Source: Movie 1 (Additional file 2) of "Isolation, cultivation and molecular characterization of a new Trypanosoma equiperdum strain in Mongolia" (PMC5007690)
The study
The authors sample trypanosomes, the single-celled flagellated parasites linked to the horse disease dourine, from the urethral tract of a naturally infected stallion, put them directly into in vitro culture, and characterise them by microscopy and PCR.

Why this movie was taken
It documents the culture step. It shows the strain named IVM-t1, a culture line from that stallion, on soft agarose medium (HMI-9 with 20% horse serum and 0.8% low gelling agarose), kept at 37 °C in 5% CO2. No drug treatment is used and there is no comparison strain. It is a single panel of light microscopy; no stain or fluorescent marker is mentioned for it, so colours and bright halos should not be read as labels. The large round yellowish object and the small clumps are not identified by the paper. The 289 frames carry no clock or scale bar; frame interval, magnification and time in culture are not given. The whole field of view is shifted between the first and last frames.

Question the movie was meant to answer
How do the parasites look, how are they distributed, and what do they do on soft agarose medium?

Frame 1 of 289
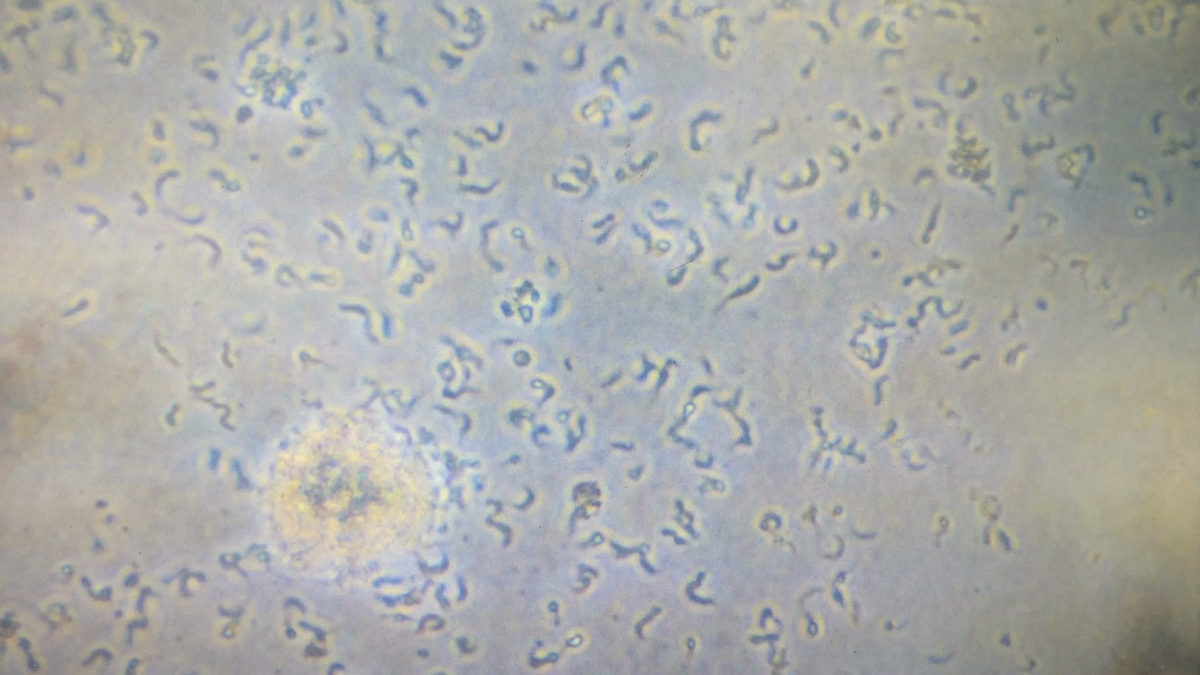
The system is a dense population of *Trypanosoma equiperdum*, a single-celled parasite, growing on soft agarose after isolation from a stallion's urethral tract. In trypanosomes generally, a corset of microtubules under the membrane gives each cell its slender shape. One flagellum, attached along most of the body, beats mainly from tip to base, bending the whole cell and pulling it forward, flagellar tip first. In the related *T. brucei*, obstacles spaced like blood cells speed forward swimming, whereas denser, tissue-like networks make cells reverse the beat and back out (PMC3499580). Which of these a soft gel resembles for this sexually transmitted parasite is open. The movie asks how the cells look, spread and behave here.

At the start, the parasites occupy nearly the whole surface, mostly as separate comma-, C- and S-shaped bodies. These curves fit flexible cells caught at different phases of the beat, though one still cannot prove movement. Their long axes point in all directions, so the population shows no common heading. Some cells touch in pairs or small clusters, which could be recent division, adhesion or simple crowding. Short, compact profiles may be rounded cells or cells seen end-on. Parasites also lie around a large granular body of unknown identity; the frame does not show whether they are attracted to it. A few cells end in a fine, tapering tail, but the attached flagella themselves are not resolved.

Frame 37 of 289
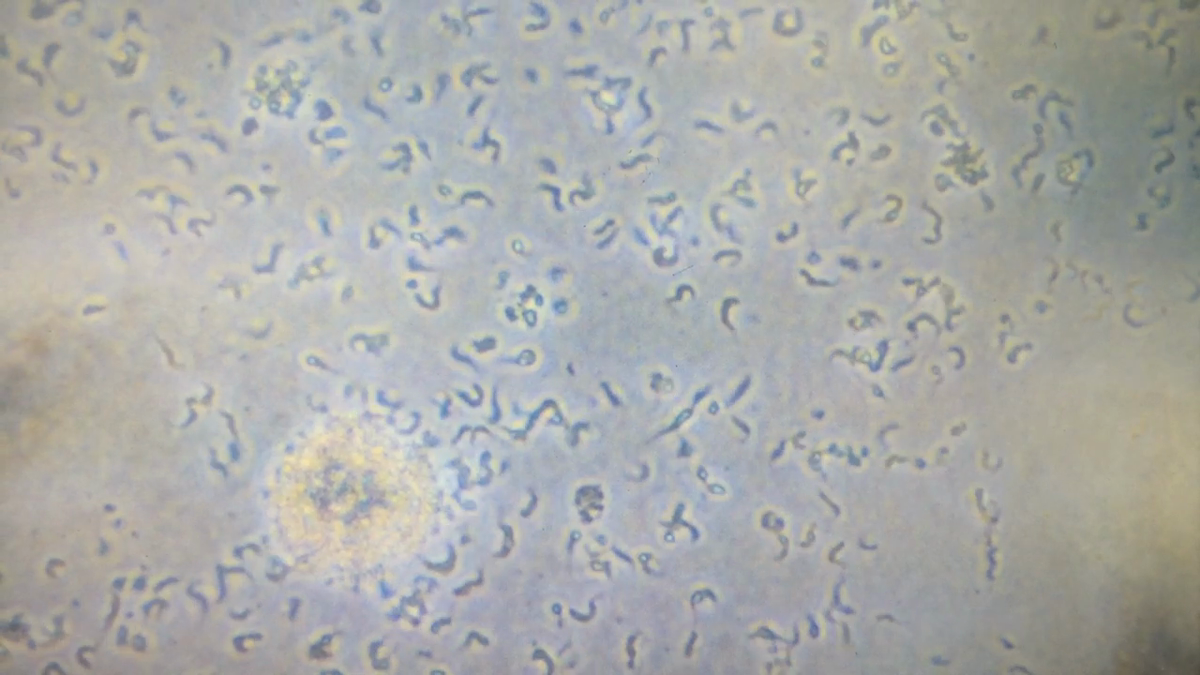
The parasites are alive and actively motile: individual cells bend, straighten, turn and change places, so the curves seen at the start are indeed passing shapes of flexible bodies. Drift cannot explain this, because the granular body and several clumps hold their positions while neighbouring cells rearrange in different directions. In trypanosomes generally, dynein motors slide the flagellum's microtubules, and bloodstream-type cells fuel this mainly by glycolysis; here the medium probably supplies the glucose.

Movement is uneven. The compact cluster near the centre keeps almost the same arrangement, while a cell at its edge repeatedly changes shape. Two short, parallel bodies nearby also stay put. These may be adhering, trapped or inactive cells, which makes a brief end-on view less likely for the persistent compact forms. Toward one side, several bodies come to lie in a file, possibly a chance encounter or a shared path in the gel. Overall, the cells show no common heading or clear gathering around the granular body.

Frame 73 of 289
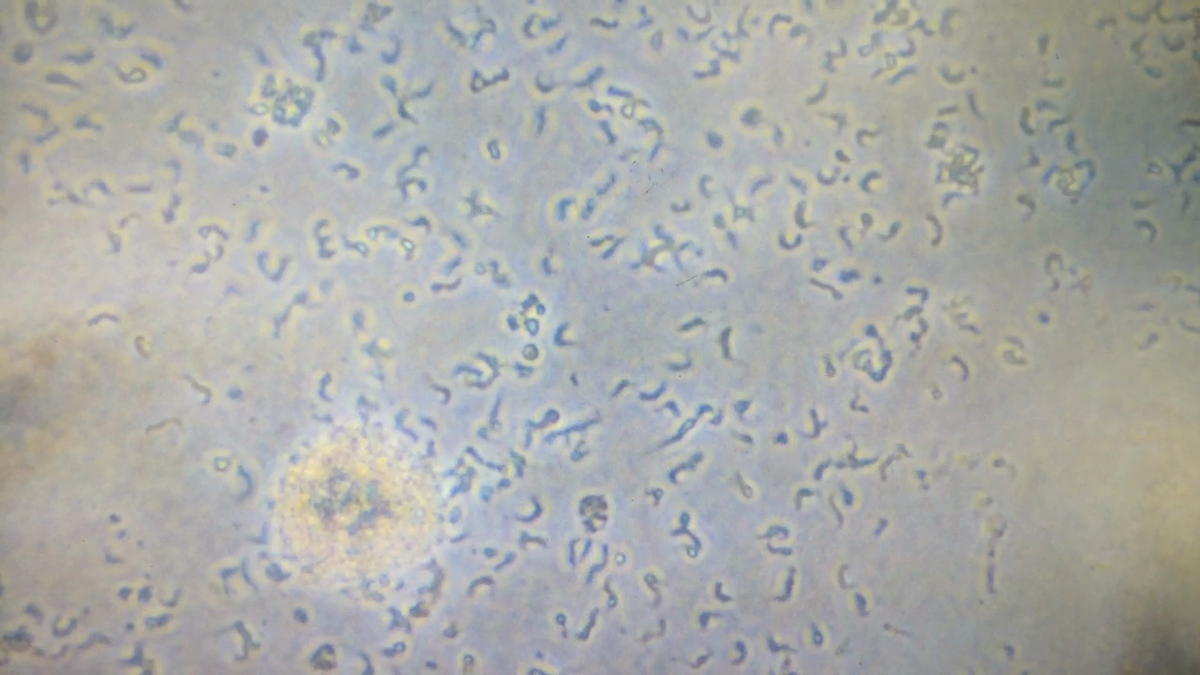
The culture keeps swimming at a steady level, with vigorous bending but no sign of collective travel. Insect-stage *T. brucei* on semisolid agarose instead assembles into communities that migrate together (PMC2813273). Free parasites here switch among hooks, S-shapes and straighter forms too quickly to follow most of them individually.

The tight clusters remain while cells at their edges come and go. A rounded body beside the central cluster stays put at first, even as an elongated neighbour leaves its side. Late in the interval another parasite lies right against its flank as it shifts about one of its own diameters toward the cluster. It shows no bending of its own, so the swimmer probably pushed it; it may be a rounded, unhealthy cell.

A long, slender form also holds its place. It looks like two bodies in line with tapering outer ends: one flexes repeatedly while the other stays nearly straight and the joint between them stays fixed. This fits late division, since in bloodstream-type *T. brucei* daughters stay joined at or near their posterior ends just before parting (PMC4159584), but two cells stuck together would look similar, and no separation is seen. The file of bodies persists, making a brief chance encounter less likely. Cells around the granular body keep turning over without clear accumulation.

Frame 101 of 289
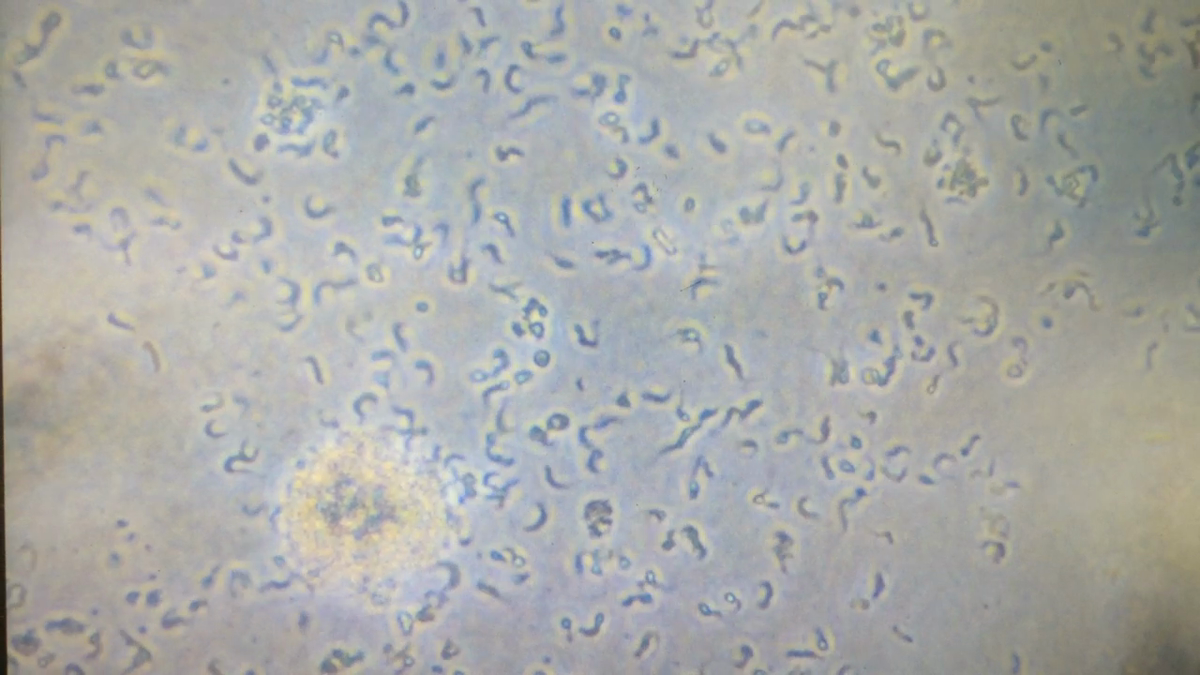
The parasites keep beating vigorously, but many bend without going far. Next to the central cluster, what appears to be one cell goes from a C-shape to a compact knot and back to a C- or U-shape while staying close by. This fits tumbling in place: in trypanosomes generally, changes in flagellar beating can reorient a cell without carrying it forward. So some compact profiles are passing views of flexible swimmers, unlike the rounded body beside the cluster, which stays round and only jostles slightly where it lies.

The long, slender form stays in place but its outline ripples: it bends into an S at its joint, then straightens again while the upper body keeps flexing. It therefore probably contains living, beating cells, joined late in division or stuck together; no separation is visible. Paired bodies beside the mottled round body also flex and rearrange nearby, while that body shows no bending. The file of parasites has shortened, so it was probably a loose, temporary grouping. Cells still show no common heading.

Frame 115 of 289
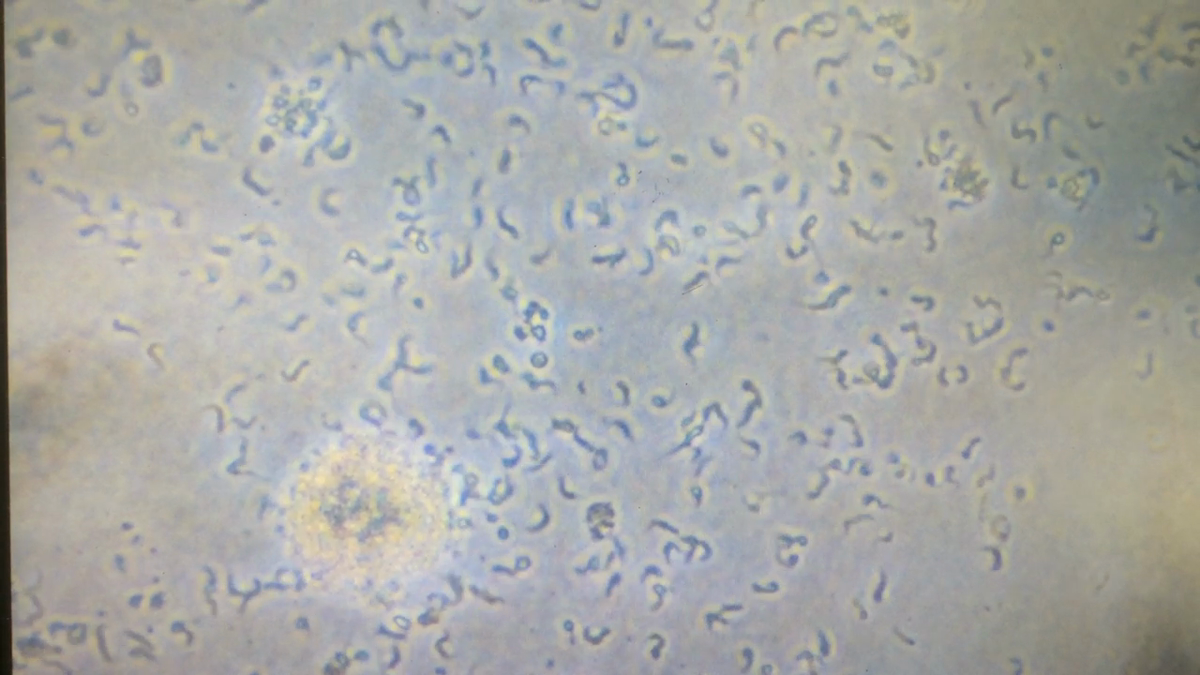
The parasites keep beating in place, and a small group beside the granular body shows how far one body can bend. Its hooked cells uncoil into a tall zigzag that looks like one chain, then part again into separate bent bodies within the same small area. The chain was therefore most likely neighbours touching end to end; this quick coming apart does not look like cell division. Some of these cells show a fine, tapering end, probably the thin front of the body with its flagellar tip.

Nearby, a lone parasite goes from a straight rod to a sharp bend and then a hook lying at another angle, with little net travel. Two more isolated cells flex the same way. Because they have open space around them, crowding alone cannot explain their poor progress. The gel may hold them, or their beat may often reverse: in *T. brucei*, base-to-tip beats can fold the flagellum back into a hook, and frequent reversals make cells tumble (PMC3499580). The mottled body and the central rounded body still show no bending.

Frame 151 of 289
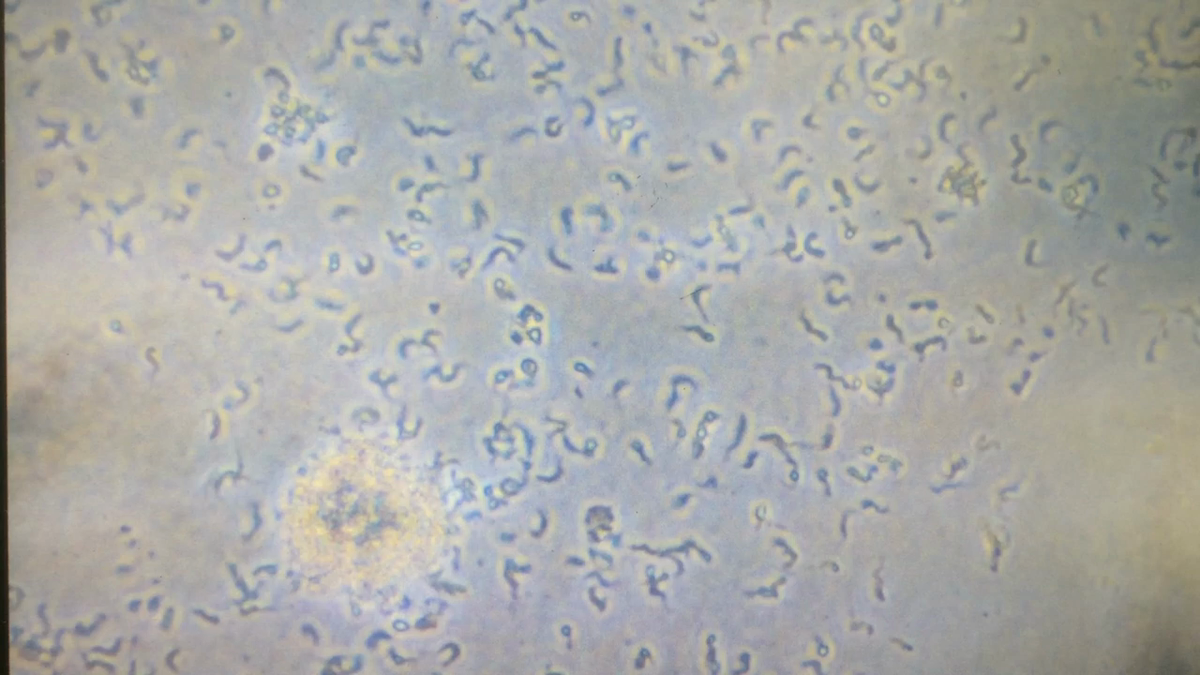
A small knot of parasites takes shape between the granular body and the central cluster. Neighbouring cells there come together as a tangle of flexing bodies, which stays in place and ends as a ragged ring. It outlasts the earlier zigzag chain, so the cells are probably sticking to one another or caught in the same spot. Incomplete division is another possibility, but nothing here shows one cell becoming several. A single knot on one side of the granular body is not convincing evidence of attraction to it.

The long, slender form now folds without coming apart. Its upper body swings through a series of hooks, its lower body shortens, and the joint between them becomes a small bright ring to which both appear attached. Beating therefore continues on each side of a persistent link, as expected for daughters that have not parted or for cells stuck at one point. Other parasites touch it in passing, so the number of cells is uncertain.

Beside the central cluster, what appears to be one cell passes from a compact oval to a hook, a curve and an S-shape, gaining less than a body length, so its compact form is reversible. The rounded body nearby still shows no bending, even with active cells around it.

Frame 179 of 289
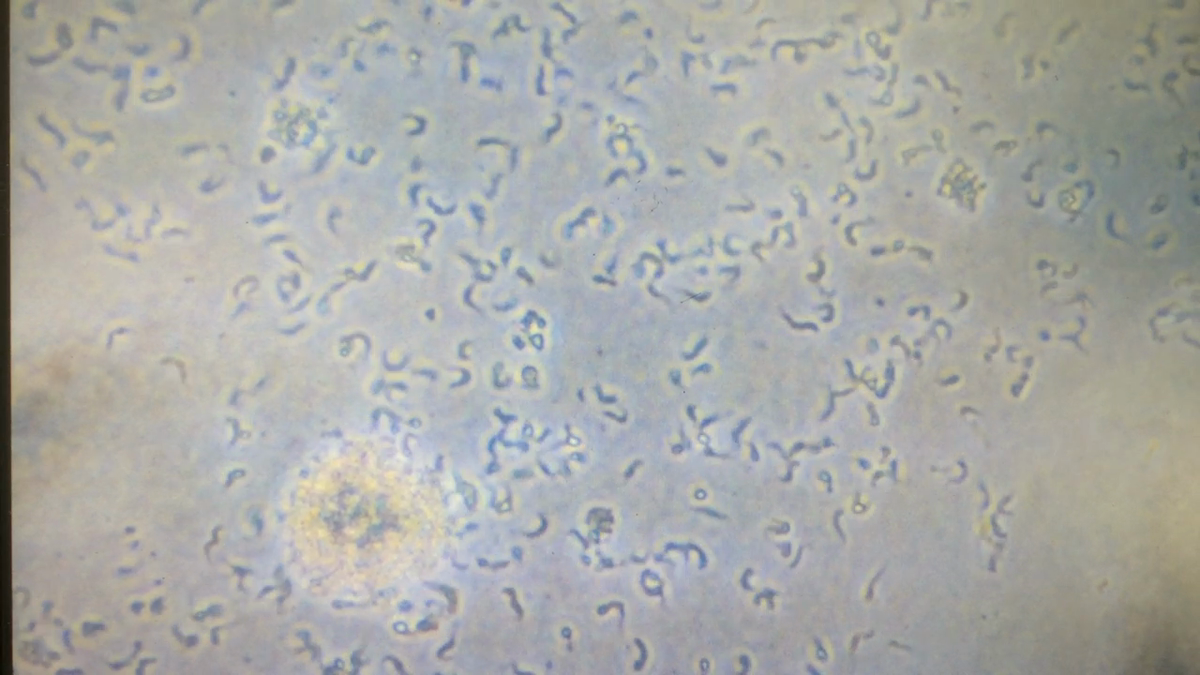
The sparsest part of the culture gives a clear view of single parasites beating without getting far. One isolated cell opens from a compact oval into a wavy rod, then arches into a hook. Its neighbour closes from an S to a near-ring, then straightens and curves again, gaining only a little ground. Both have open space around them, which strengthens the case for a hold by the gel or frequent changes in beat direction rather than crowding.

The knot beside the granular body proves less stable than I suggested: its ragged ring opens, and the cells end as a looser group. They were probably lightly caught rather than firmly bound.

Farther from the granular body, a rosette of small, compact profiles keeps its form while an elongated cell at its edge flexes. Its cells may adhere more firmly; in other trypanosome cultures, antibodies or incomplete division can produce clumps, but neither cause is shown here. A dark compact body beside it never bends.

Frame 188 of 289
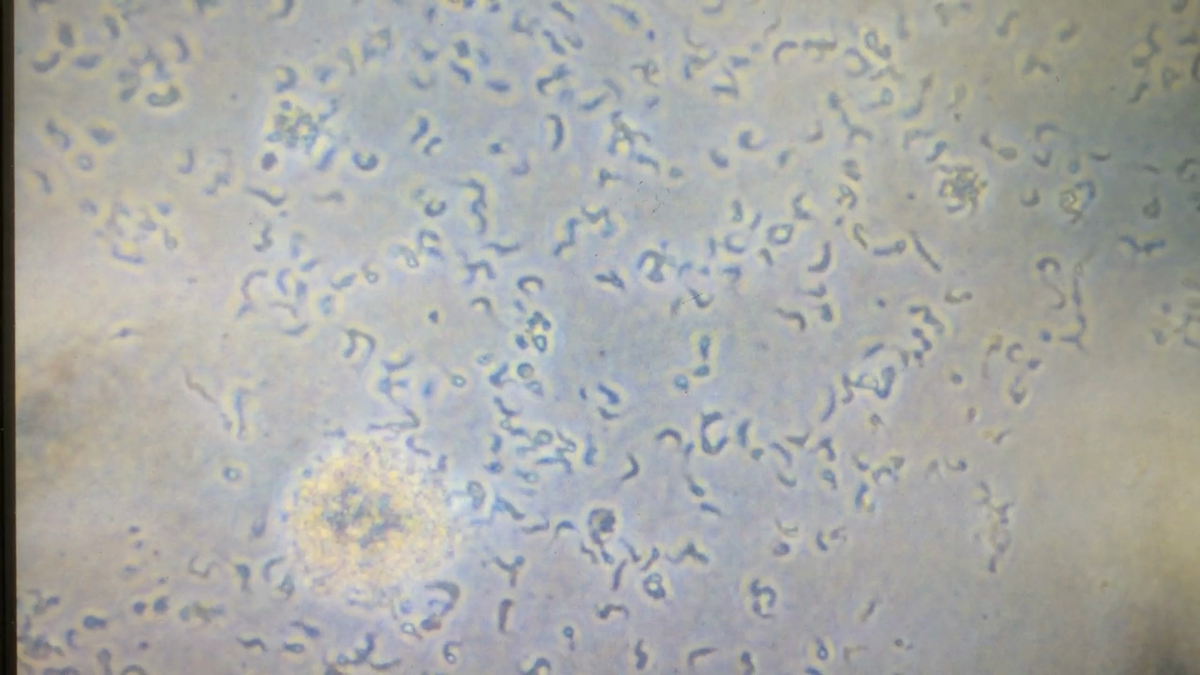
In the sparse area beside the granular body, one parasite makes some real headway. It unbends from a hook into a wavy rod, then stretches toward a pair of cells near that body. Its whole body shifts the same way by nearly a body length within these nine frames, far more than the field drift, so it has advanced as well as straightened. This fits a run of beats in one direction, and weakens the idea that the gel holds every isolated cell. Related trypanosomes in blood films also include cells that alternate tumbling with directed swimming (PMC4752354). Its outline grows long and thin as it straightens and remains one tapering body, with a separate small profile just ahead of it. Its isolated neighbour only flattens from a hook into a shallow bend, staying put.

Near the rosette, active cells open from compact or C-shaped forms into rods and zigzags, while the rosette and its dark companion barely change. A looser group farther out rearranges into a rough ring without dispersing, so crowding or weak contact probably keeps these flexing cells together.

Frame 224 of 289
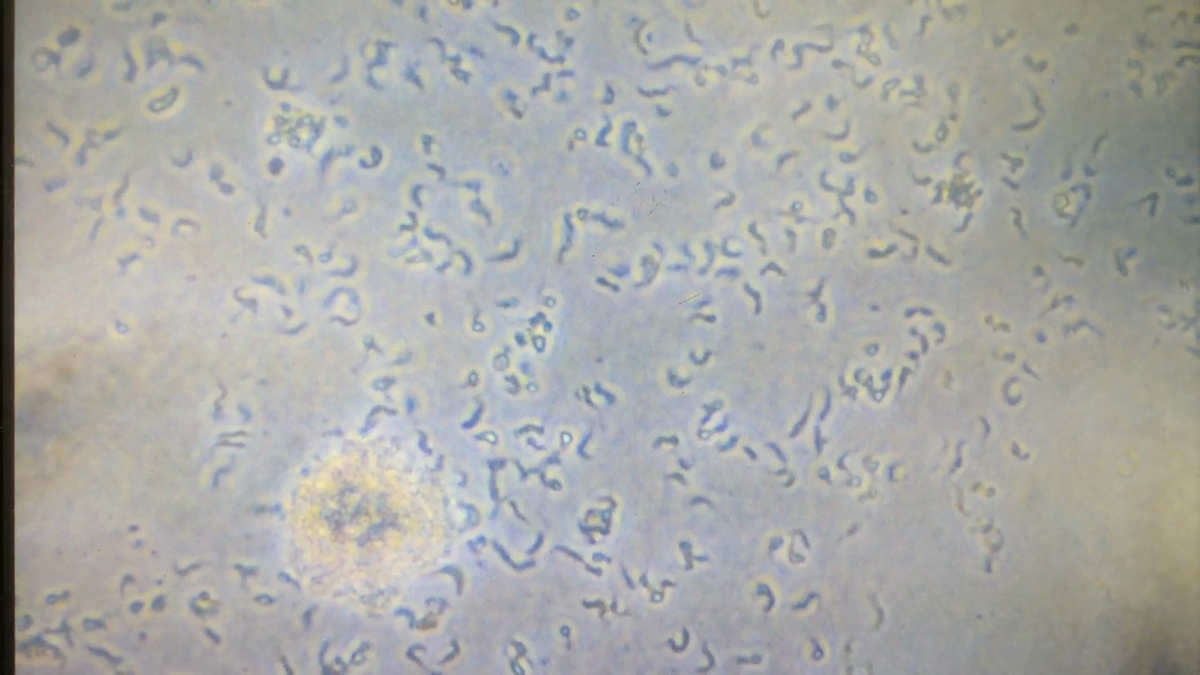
The parasite that made headway runs into the pair beside the granular body, and its progress dissolves into a tangle of flexing cells. Its thin body closes the gap, disappears into a compact ring with them, and a similarly thin body then reaches out on the far side. It may have pushed past, although crossing bodies hide which cell is which. The group soon loosens into an arch, hooks and two short parallel bodies, so contact here is brief and cells slip free. The parallel bodies appear by rearrangement, so they are not evidence of division. Just below, a ring-shaped parasite slowly opens into a rod and then a hook without moving off.

The isolated neighbour in the sparse area does the reverse: it draws in from its shallow bend and becomes a small ring or oval that keeps the same place to the end of the interval. It may be tightly coiled or tipped end-on, since it reopened from such a shape before.

The rounded body beside the central cluster is displaced sideways by up to a body length while active parasites crowd its flanks; it never bends, so they probably push it. Two dark, rounded bodies side by side near the sparse edge also never bend and are probably unhealthy or dead. The rosette persists.

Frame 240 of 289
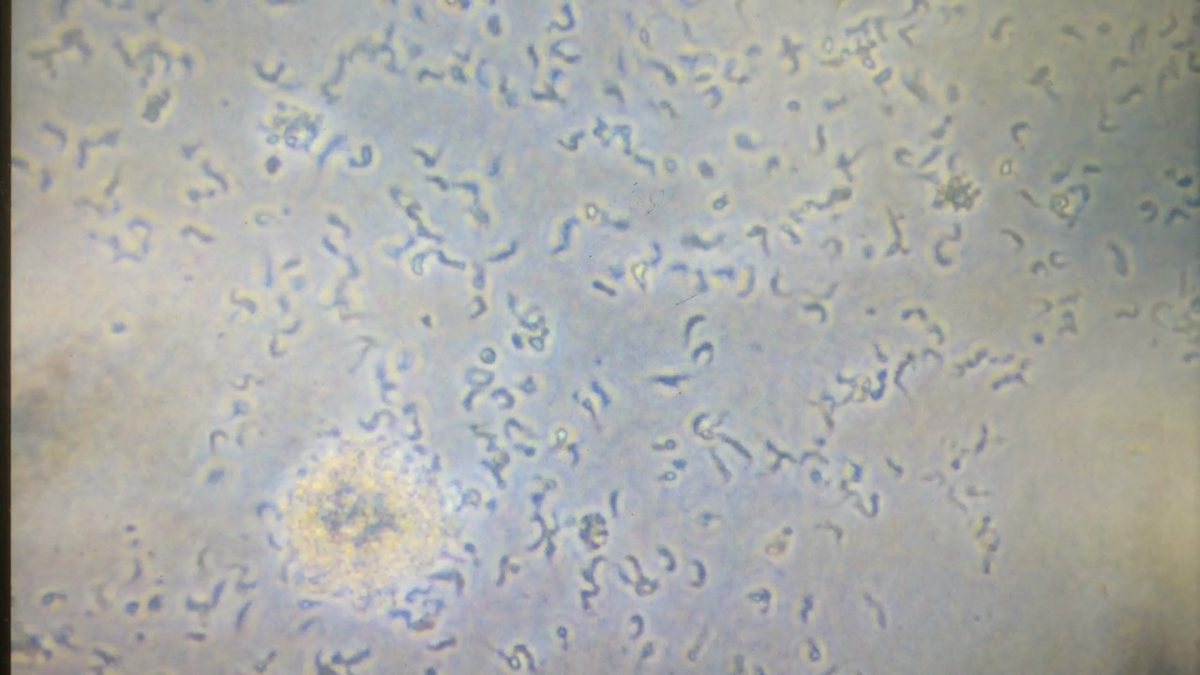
The two short parallel bodies beside the granular body now prove to be two cells, settling the question left open last time. They arch together, overlap in a long wavy outline, then slide into a crossed, nearly end-to-end arrangement and finish as two separate small curves. Their own beating probably works them loose from a weak contact. Since they came together by rearrangement, this parting is better read as the end of an encounter than as division.

Their neighbours on either side take the opposite course: a hooked cell curls into a compact oval, and another becomes a small round profile, both staying that way to the end of the interval. They may be tightly coiled or tilted up end-on; earlier cells reopened from such shapes, so rounding up to die cannot be assumed.

The two dark, rounded bodies still do not bend, and the rosette endures, while free slender cells elsewhere keep changing shape without a shared heading.

